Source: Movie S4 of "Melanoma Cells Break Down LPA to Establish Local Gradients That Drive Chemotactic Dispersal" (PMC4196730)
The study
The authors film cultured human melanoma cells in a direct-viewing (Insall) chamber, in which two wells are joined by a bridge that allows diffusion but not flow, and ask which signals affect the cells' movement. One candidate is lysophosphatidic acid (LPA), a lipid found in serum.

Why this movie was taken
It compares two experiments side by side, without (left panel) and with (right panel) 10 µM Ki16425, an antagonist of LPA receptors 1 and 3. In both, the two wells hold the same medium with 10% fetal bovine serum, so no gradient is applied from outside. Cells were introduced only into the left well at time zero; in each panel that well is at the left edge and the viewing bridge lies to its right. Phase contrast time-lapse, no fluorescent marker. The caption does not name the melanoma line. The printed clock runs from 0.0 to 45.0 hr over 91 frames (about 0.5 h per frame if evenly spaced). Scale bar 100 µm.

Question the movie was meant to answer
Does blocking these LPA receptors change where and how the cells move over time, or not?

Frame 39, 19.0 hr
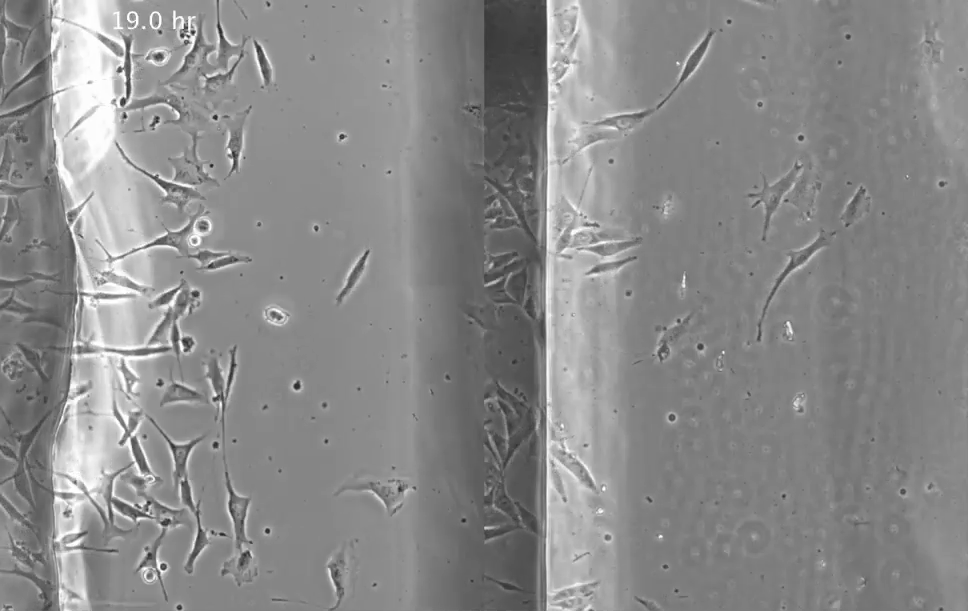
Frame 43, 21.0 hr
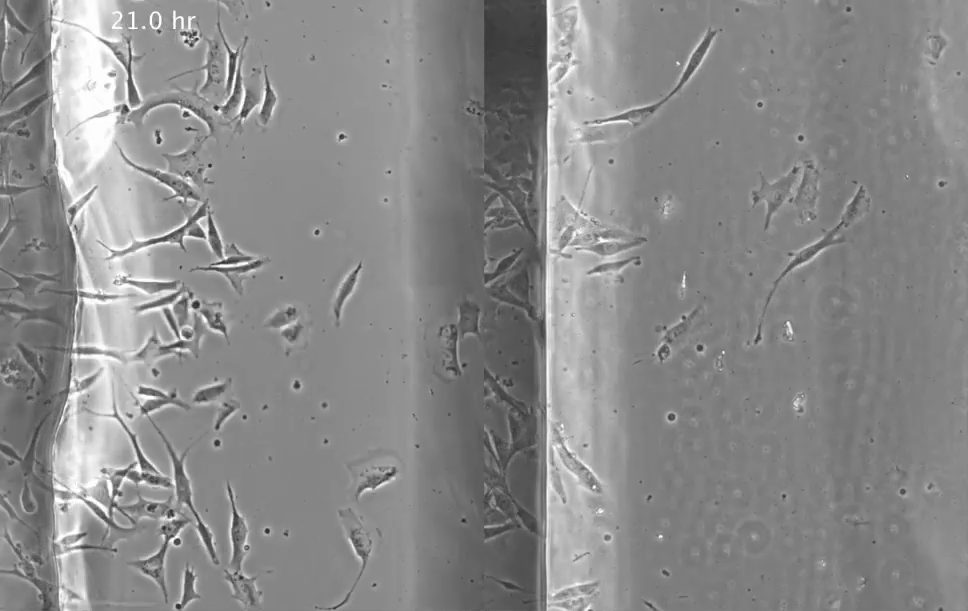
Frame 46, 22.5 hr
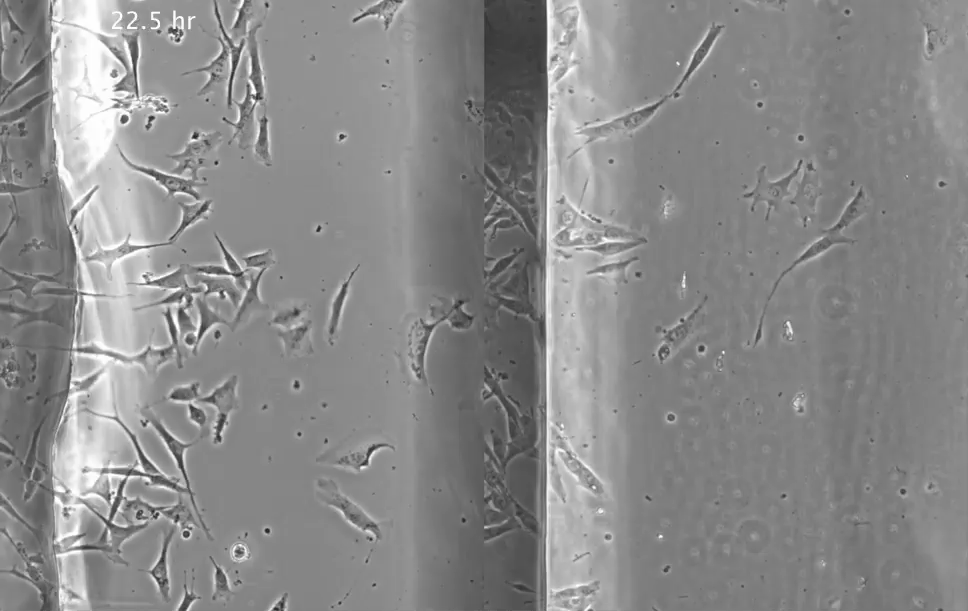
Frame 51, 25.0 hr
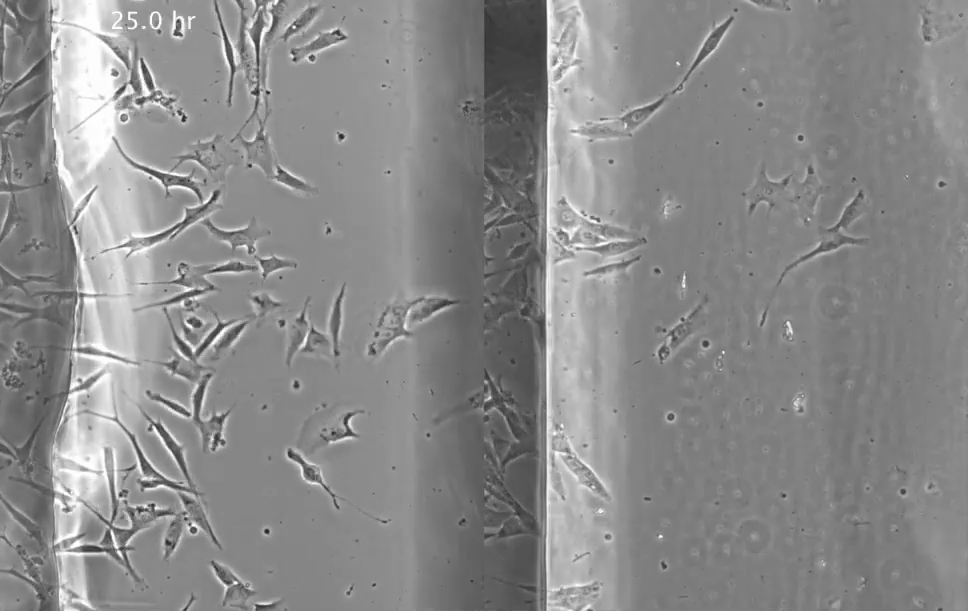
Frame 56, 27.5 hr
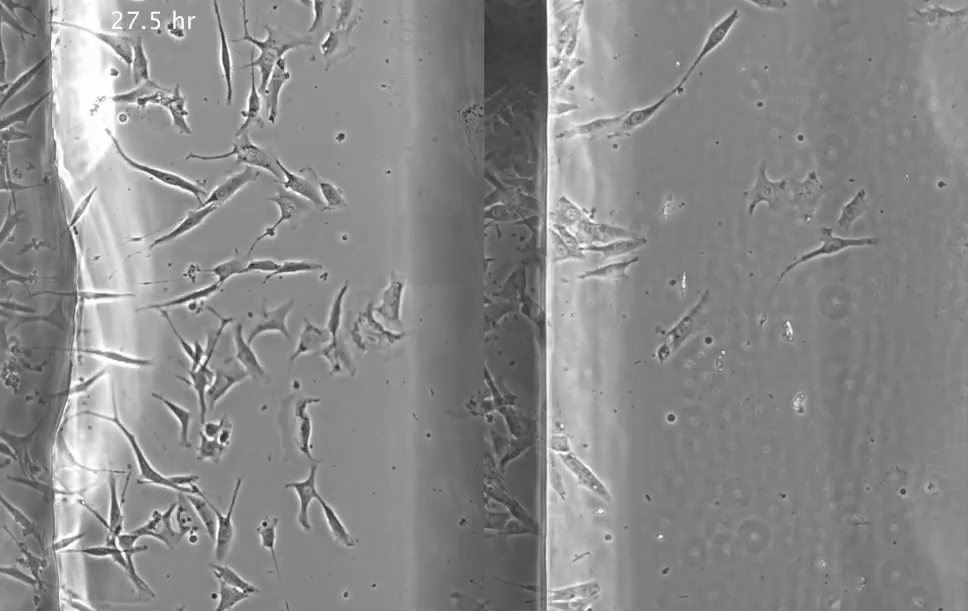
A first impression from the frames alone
Several separate untreated cells ahead of the crowd turn toward the well within the same few hours. Seen: between about 20 and 26 hr, cells out of contact with the front head toward the well with broad ends facing it, while the crowd is still expanding outward. Established: if the crowd breaks down LPA, free cells should see more LPA away from the crowd and move outward. Inference: the shared inward heading is the opposite of a simple self-made repulsive pattern. It could mean a crowd-derived attractant (released LPA, growth factor or matrix), a gradient peak lying between crowd and strays, or far-side cells depleting their own side. With so few cells, chance persistence could produce it too.

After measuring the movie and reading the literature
Stray melanoma cells briefly move toward the crowd
In one movie, five melanoma cells ahead of the spreading crowd move toward it for several hours, but they amount to about three events (two cells that meet, a pair entering together, and one entering from the top), and although the runs are longer than simple wandering predicts, nothing in the movie shows what causes them.

Five of five named untreated cells move toward the loaded well between about 20 and 27 h, by 72, 40, 94, 73 and 90 µm, in a picture stable to 0.3 px. This is one movie and about three independent events.

'Separate cells turning' is too strong. Only the long-tailed cell visibly reverses, as its mask gap to the lower leader falls from 37 to 0 µm; the two then travel together. The two far-side cells arrive from the right margin as a pair and the fifth from the top edge, so their earlier headings are unknown, and a cell can only appear at the right margin by moving inward. At least four other strays do not join: a spindle cell, a newly divided pair counted once, and two cells at the far edge. Inward and outward runs also occur at other times.

Is chance enough? The result goes against the simplest version. A random walk fitted to strays outside the window gives p=0.006 for the leader and near zero for the fifth cell, and starting at the margin does not rescue the far-side pair. Only faster, more persistent cells make most of the runs plausible (three of seven events: 0.06-0.18), and still not the fifth cell. Such cells exist: in Movie S5's vehicle panel, with no crowd and serum outward, one ran 98 µm inward in 5 h. But only about 2 of 29 tracked cells there reached 70 µm by 7 h, against 4 of 5 here. That panel has an outward cue, and the window here was chosen after looking, so the rates are not strictly comparable.

In S1 the one clear stray went out 182 µm and drifted back 54 µm; in S3 one went out 115 µm and one stayed. The shared turn was not seen again, in few strays.

The premise that free cells must steer outward is also doubtful. Later work from the laboratory says LPA in 10% serum saturates the receptor until cells break it down; simulated cells at the very front saturate and drop back. On a uniform-serum bridge cells go to the nearest well, and blocking autotaxin did not weaken this, which disfavours crowd-made LPA. Growth-factor gradients did not steer these cells. None of this was measured in Movie S4.

I put about 50% on fast, weakly guided cells plus edge entry, one encounter and selection; the rest is split among unseen depletion, local guidance and a crowd cue (about 10%). The figures and passages opened do not report these strays. The deciding test, strays filmed with and without a crowd and the whole bridge in view, cannot be run here.

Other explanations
1. Contact or near-contact turning of E by D (1 cell): about 50% for that cell. For: reversal as the gap reaches 0. Against: D does not recoil, they then travel together; Fig S1 shows contacts not steering. 
2. Entry bias for F, G, H: contributes to initial heading (about 80%) but does not explain the length of the runs. 
3. Non-LPA attractant from the crowd (growth factor, matrix): about 12%. For: size and overlap of runs beyond the fitted walk. Against: 4 strays not joining, not seen in S1/S3, crowd itself goes out, growth-factor gradients gave no steering (Fig 4A-B). Autotaxin-made LPA is disfavoured: the inhibitor did not reduce outward steering (PMC5665449). 
4. LPA peak between crowd and strays, or depletion by unseen far-side cells: about 13%. For: at least 4 cells are seen at the right margin and the far well is out of view. Against: uniform-serum bridges give gradients toward the NEAREST well (PMC5665449). 
5. Other guidance (surface texture, neighbour following in F/G): about 20%, untested. 
6. Drift or repeated frames: <2%; frame-difference spikes every 15 frames without shift. 
Percentages for 3-5 and the best reading are my judgement.

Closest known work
PMC5665449 (opened), nearest: same group and chamber, uniform serum. Right-side cells go right and left-side cells left; lost with Ki16425 or LPP3 knockdown. Same: self-made gradients on the bridge. Differs: seeded clusters, population statistics; no cells moving toward a crowd in the passages read. Left as new: only an unexplained 3-event inward movement ahead of a front. 
PMC4794234 (opened): front receptors saturate and those cells drop back; Dictyostelium and simulation. 
PMC5095226 (opened): fits this paper's melanoma dispersal data; self-generated gradient plus overcrowding; densities, not strays. 
PMC7066204, PMC4761371, PMC4607978: search abstracts only; the last reports chemotactic aggregation of tumour cells in 3D.

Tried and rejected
Automatic linking gave 15 broken fragments, so the window was hand-tracked; fitted walk uses 7 automatic stray tracks, mostly slow residents, whose centroid noise may shorten the fitted persistence. My first conclusion, that persistent wandering fits, was weakened by that fit. Ki16425 strays viewed, not tracked. Shared drift rejected. One script stopped after giving scale bars, rerun.

